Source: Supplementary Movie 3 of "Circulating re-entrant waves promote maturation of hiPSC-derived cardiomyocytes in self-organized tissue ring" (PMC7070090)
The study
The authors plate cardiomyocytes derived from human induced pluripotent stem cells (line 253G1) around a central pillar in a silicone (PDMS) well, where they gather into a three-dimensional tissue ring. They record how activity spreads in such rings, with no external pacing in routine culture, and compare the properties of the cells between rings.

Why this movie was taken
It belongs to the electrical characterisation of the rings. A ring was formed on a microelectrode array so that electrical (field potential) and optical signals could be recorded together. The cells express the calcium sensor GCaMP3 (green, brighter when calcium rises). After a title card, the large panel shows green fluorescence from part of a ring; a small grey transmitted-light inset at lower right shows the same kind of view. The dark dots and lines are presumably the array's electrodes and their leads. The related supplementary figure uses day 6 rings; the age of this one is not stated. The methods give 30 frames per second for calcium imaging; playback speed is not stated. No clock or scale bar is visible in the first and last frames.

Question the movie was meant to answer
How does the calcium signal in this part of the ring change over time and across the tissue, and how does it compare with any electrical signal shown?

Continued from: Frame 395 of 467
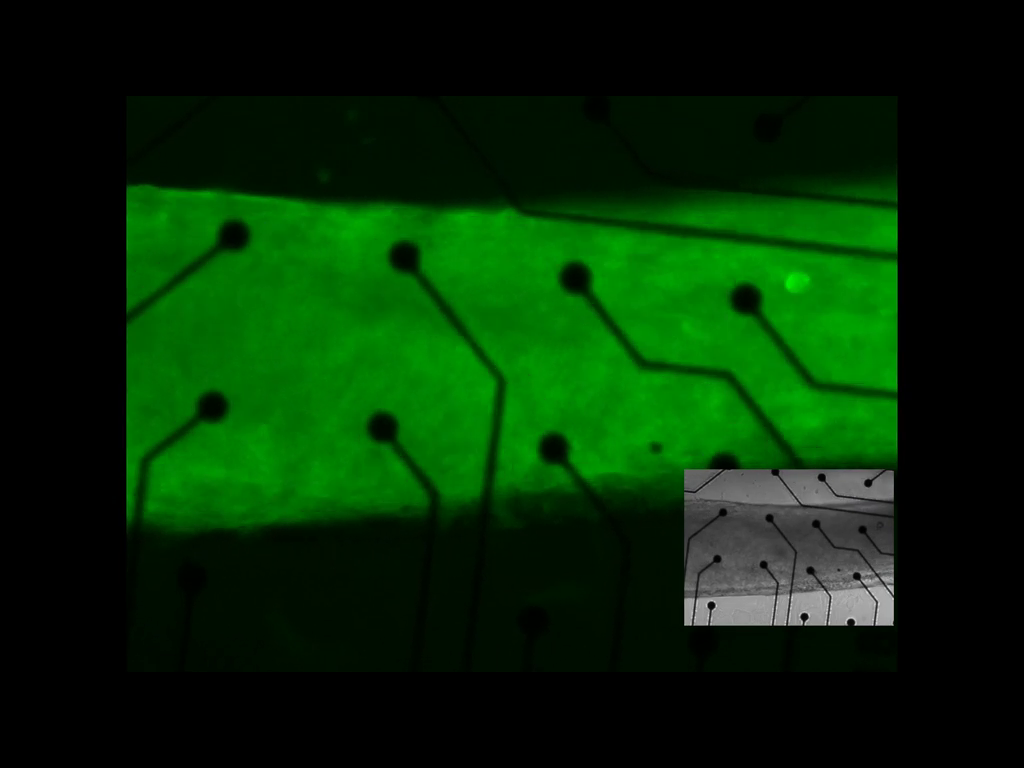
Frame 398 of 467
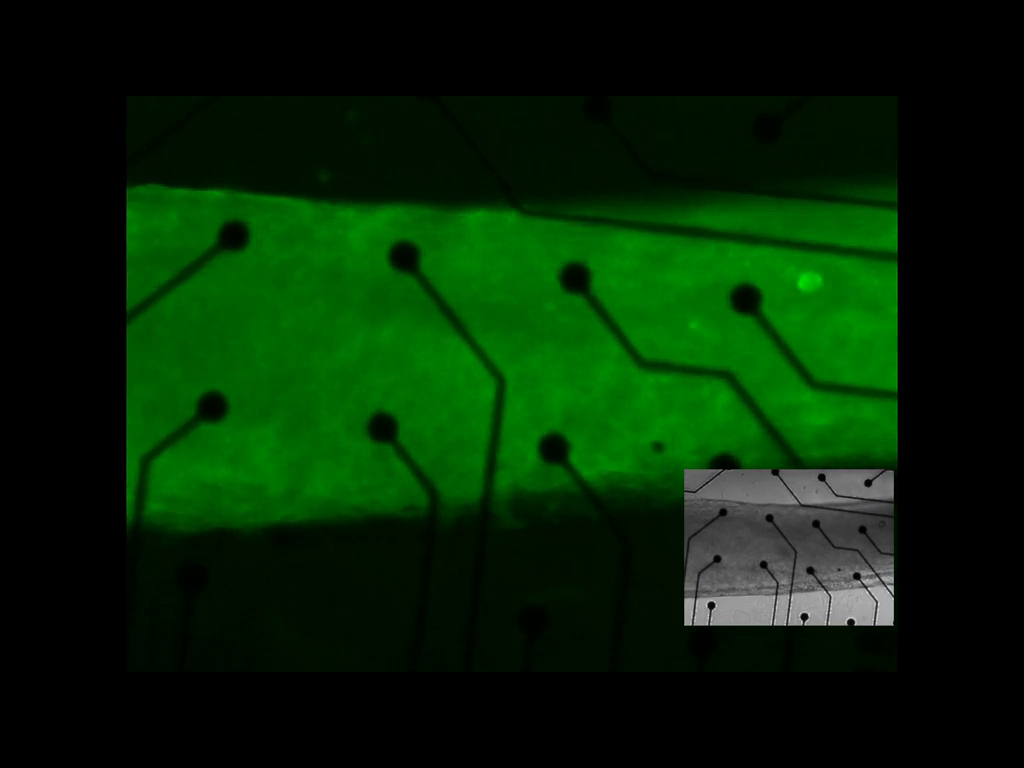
The cardiomyocytes are relaxing and clearing calcium from this beat, and no new upstroke has begun; the 10.9-frame cycle predicts one near frame 401. GCaMP3 dims frame by frame across the segment. The left centre, which had lost less by frame 395, now falls clearly, so the late-activated tissue follows the right side down. The left centre stays the dimmer region throughout. With calcium now low everywhere, that contrast probably reflects thickness or sensor expression, while the wave adds a timing difference on top.

The markers recover along nearly the same course although they were displaced by very different amounts. By frame 396 the dark speck, the small bright spot and the round body have each regained roughly two thirds to three quarters of their displacement, and by frame 397 about nine tenths or more. The small spot sharpens as it settles, and the body nearly stops at frame 398. Such a shared, decelerating return fits viscoelastic recoil of one connected tissue as crossbridges detach, and gives no sign that the round body lags. Fluorescence is still falling at frame 398, when movement is nearly over, which fits slow sensor decay. The view leaves the wave's source unresolved.

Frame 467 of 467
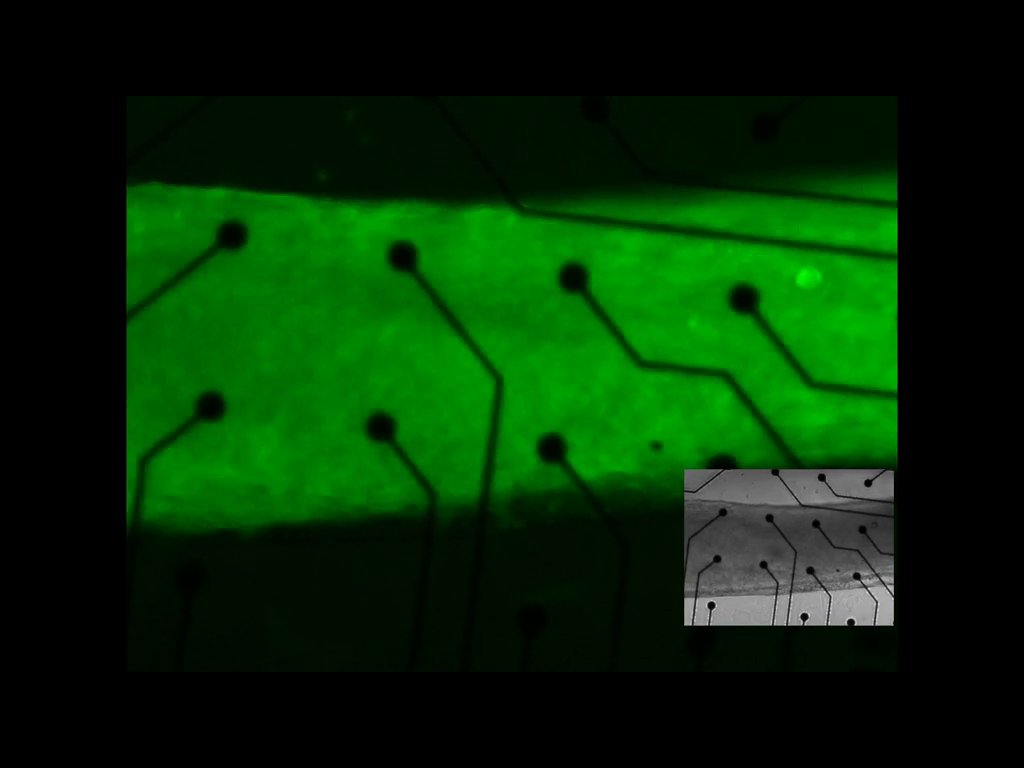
The cardiomyocytes reach the movie's end still on rhythm, relaxing from one beat and starting another. Right-side upstrokes at frames 390 and 466 are 76 frames apart, which fits seven cycles of about 10.9 frames, or roughly 140 to 165 per minute depending on the video's true frame rate, if playback is real time.

GCaMP3 is high across the segment by frame 459. The right dims first at frame 460, and calcium is low everywhere by frames 463 to 465. At frame 466 the right brightens while the left centre lags, catching up at frame 467. The round body repeats its sequence: furthest left near frame 459, nearly recovered by frame 463, pulled right at frames 465 to 466, then reversing at frame 467. This again fits tissue farther right shortening first.

The movie therefore supports a regular calcium wave passing right to left, with contraction following. It shows no field-potential trace, so it cannot show the electrical timing. It shows only part of the ring, so it cannot by itself separate a circulating wave from a rapid focus; the authors describe this ring as carrying one re-entrant wave, and the pace and direction seen here fit that.

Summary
The ring's cardiomyocytes form a continuous, electrically coupled band. In such cells, depolarisation admits calcium, calcium activates the myofilaments, and pumps and exchangers then clear it. After the title card, this segment beat steadily from about frame 99 to frame 467. GCaMP3 transients recurred every 10.9 frames (right-side upstrokes near frames 205, 260, 369, 390 and 466), 34 upstrokes in all, with none dropped and no beat-to-beat alternation in size. The video repeats some frames and skips others, so its frames are not exactly acquired frames; if playback is real time the rate is roughly 140 to 165 beats per minute.

In every well-sampled beat, the tissue around the round body brightened first and the left centre followed (frames 108, 184–185, 205–206, 369–370, 466–467). Averaged over all beats the delay grows steadily along the tissue to about 0.9 frame across the whole view. Recovery ran in the same order (frames 200, 210, 395). A fixed contrast, with the left always dimmer, lies on top of this and probably reflects thickness or sensor expression. Contraction followed calcium by about a frame, with peak displacement late in or after the calcium plateau, and most recoil finished before fluorescence reached its minimum (frames 213, 398). The rhythm neither slowed nor reversed.

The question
The movie answers this partly. Over time, calcium rises and falls regularly throughout the visible segment. Across the tissue, activation passes right to left, best seen at frames 184–185, 205–206, 369–370 and 466–467, with matching recovery order at frames 200, 210 and 395. The missing scale and uncertain frame rate prevent a conduction speed. The electrical comparison is not answered, because electrodes are visible but no field-potential trace appears.

This partial view cannot by itself distinguish circulating re-entry, a rapid focus or pacing. The authors' description of the movie says that this ring carries one re-entrant wave, and the evidence fits. In their Supplementary Movie 2, the ring labelled as having no re-entrant wave beats every 45 frames with all parts nearly together, the one-wave ring every 12 frames with timing that advances by about one full cycle around the loop, and the two-wave ring every 8 frames. The present ring's 10.9 frames is closest to the one-wave ring. Its delay, about 8% of a cycle across the view, would mean that this segment is about 8% of the circuit if one wave travels at uniform speed.

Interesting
First, the round body often moves right just before its main leftward pull (frames 205, 369, 379, 390, 466). The small bright spot and the tissue among the left-hand electrodes do the same by less, so this is not just a loosely attached cell. Earlier-contracting tissue may stretch tissue not yet shortening, which could affect stretch-sensitive channels. I am confident of the motion, less of the cause, since anchorage also shapes it. Strain mapping with embedded beads, repeated with blebbistatin, would test it.

Second, fluorescence barely pauses at its minimum, which on the displayed scale is still about 70% of the peak. Calcium may not clear fully between beats, but resting sensor signal or slow sensor decay could explain this; confidence is low. In other work GCaMP3 releases calcium at about 5 per second at 37 °C, a half-time near 130 ms (PMC4630588), comparable to the fall seen here, so the sensor may set much of the decay. A faster ratiometric dye, and recording after the rhythm is stopped, would separate these.

Third, the rhythm is fast for spontaneous human iPSC-derived cardiomyocytes yet shows no alternation. In closed-loop monolayers, tissue with a travelling wave beat at about 220 per minute and tissue without one at about 32 (PMC10850789). The pace therefore suggests rapid recovery of excitability under a circulating wave; I am fairly confident of re-entry given the authors' label, though the frames alone do not prove it. Whole-ring voltage mapping and cutting the ring would test it: a cut should end circulation, while a focus should persist.

